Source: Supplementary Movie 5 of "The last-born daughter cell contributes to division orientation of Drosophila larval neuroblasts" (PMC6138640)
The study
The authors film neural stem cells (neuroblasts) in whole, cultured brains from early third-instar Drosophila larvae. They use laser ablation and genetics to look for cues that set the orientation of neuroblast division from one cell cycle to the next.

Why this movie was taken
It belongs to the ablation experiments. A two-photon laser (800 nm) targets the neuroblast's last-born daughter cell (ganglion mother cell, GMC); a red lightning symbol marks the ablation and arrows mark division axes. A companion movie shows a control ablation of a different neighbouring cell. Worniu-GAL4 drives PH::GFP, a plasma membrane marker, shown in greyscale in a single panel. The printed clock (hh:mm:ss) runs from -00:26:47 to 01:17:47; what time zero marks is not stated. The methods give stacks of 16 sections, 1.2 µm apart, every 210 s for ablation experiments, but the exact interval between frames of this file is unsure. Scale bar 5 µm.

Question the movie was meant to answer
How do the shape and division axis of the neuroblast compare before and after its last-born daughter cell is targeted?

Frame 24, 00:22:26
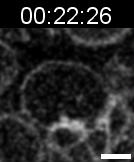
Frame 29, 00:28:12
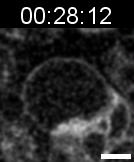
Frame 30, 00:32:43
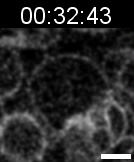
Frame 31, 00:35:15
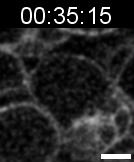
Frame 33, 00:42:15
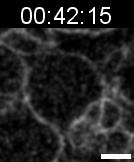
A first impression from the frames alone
The second division axis points at the displaced contact with the damaged GMC, so the cue may have moved instead of being lost. Seen: estimated by eye from the neuroblast centre, the bright contact lies about 10-17° from the field's vertical before and at targeting (00:04:19 to 00:22:26). It lies about 28-45° toward the flank from 00:35:15 to 00:48:42, before full rounding. The hazy body sits on the same side, roughly 30-35° at 00:42:15 and 00:52:12. The authors' second arrow is about 40° from vertical and the first about 2°. The roughly 38° turn therefore nearly matches the shift of the remnant contact. Inference: two readings fit. Ablation may weaken the cue and let the axis drift, or the damaged daughter, its membrane patch or the whole lineage is displaced and the neuroblast still divides toward it. Measured against the GMC site instead of the image frame, the axis change may be small. This could also help explain why turns differ between ablations.

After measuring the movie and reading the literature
Stem cell divides toward its damaged daughter's side
In one fly neural stem cell, the remains of its laser-damaged newest daughter appeared roughly 10-20° further round the cell and the next division turned about 38° to the same side, but the size of the shift depends on how it is measured and a change of view could have produced it.

The tests that would decide this could not be run: the 3D angle between the second axis and the remnant just before rounding, and a correction for tissue rotation. My attempt at the second failed across a change of view. What follows is one cell in one section, plus two more ablated cells for comparison.

A fly neuroblast usually buds each daughter (GMC) where it budded the last. Here the last GMC is hit by a laser and the axis turns from 2.3° to 39.8°. The reader asked whether the cue was lost or merely moved, since the bright contact with the damaged GMC shifts to that flank.

The interphase shift is seen, but its size is loose. By contour it is 13° and for the hazy body 14°; over twelve window and threshold settings it is 8-24°. All are below the 37.5° turn. The contact then lies -1 to 13° from the later axis. When the two rounding frames are added, the shift falls to about zero (-6 to +6°), because the patch has faded. The position that matters most, just before polarity forms, is therefore not measured. The shift also appears exactly when large neighbours enter and the view changes. In the unperturbed first cycle the contact misses the axis by 3-25°, so closeness within 13° is weak evidence.

In other ablated cells the side agrees but the angle does not. Movie 7's axis (69.8°) overshoots its contact (24-48°). In Fig. 2d, by eye, the patch is near 25° and the axis near 67°. Side agrees in 3 of 3, angle in 1 of 3. Among controls, Movie 6 turns 105° in projection although its intact GMC stays near the bottom, and Movie 4 hardly turns.

The paper holds most of the idea. Fig. 1 shows that undamaged neuroblasts follow a moved GMC; the Discussion allows neuroblast rotation after ablation and says tubules persist. Supplementary Fig. 2 shows that ablation targeted the GMC together with another neighbour, so the haze may include two cells. In Fig. 5c, ablation adds nothing detectable to Sep1 RNAi, which leans weakly toward a disabled contact. None of the figures opened plots the axis against the remnant.

Verdict: a same-side shift in one cell, of uncertain size and cause. What is left is a test: measure the Fig. 1 angle β against the remnant in 3D for the 35 ablated cells. I put the moved-cue reading at about 15%.

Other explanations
1) Moved cue: the damaged contact still guides the axis (about 15%). For: side agrees in 3 of 3; small residual in 1 of 3; tubules persist after ablation. Against: overshoot of more than 20° in 2 of 3; contact already off-centre before ablation in Fig. 2d and perhaps Movie 7; no 3D test. 2) Rotation of the whole neuroblast or lineage (about 15%). For: the authors say they cannot exclude neuroblast rotation. Untested: annulus correlation across the view change gives contradictory offsets, r about 0.3-0.6. 3) Hazy body widened because two cells were hit (about 5%). For: Supplementary Fig. 2, the GMC and another neighbour were always targeted together. Against: the left edge also moves about 12°. 4) Axis drawn to the wound whichever cell is hit (about 5%). For: Movies 5, 6, 7 turn to the debris side. Against: Movie 4 does not, and control ablations as a group do not differ from no ablation (p = 0.13).

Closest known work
PMC6138640 (source paper, opened): same principle, division follows the GMC's new position, shown for intact moved GMCs. What is left as new: comparing the post-ablation axis with the damaged remnant, which I did not find in the parts read. PMC4978527 (abstract only): a membrane invagination orients division in ascidian epidermis; different system, no damaged daughter. PMC8641948 (abstract only): cortical actomyosin and neuroblast polarity; no daughter displacement. PMC9249821 (abstract only): laser ablation of centrosomes in fly neural stem cells; different target. Five searches returned no measurement against a damaged daughter; a limited search.

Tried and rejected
Brightness-weighted haze centroid: gave 18-41° for an intact GMC at about 0°, so it failed its control. Annulus correlation for tissue rotation: stable within 4° between neighbouring pre-ablation frames, contradictory across the view change, so drift correction failed. First cycle as positive control: contact at -1 to -23° in frames 1-4 against a first axis of 2.3°, so the contact in one section misses an unperturbed axis by 3-25°. My own earlier single figure (shift = a third of the turn) did not survive the window and threshold test and is replaced by 8-24°, or about zero once rounding frames are included. Movie 7 frame 30: segmentation failed, discarded.

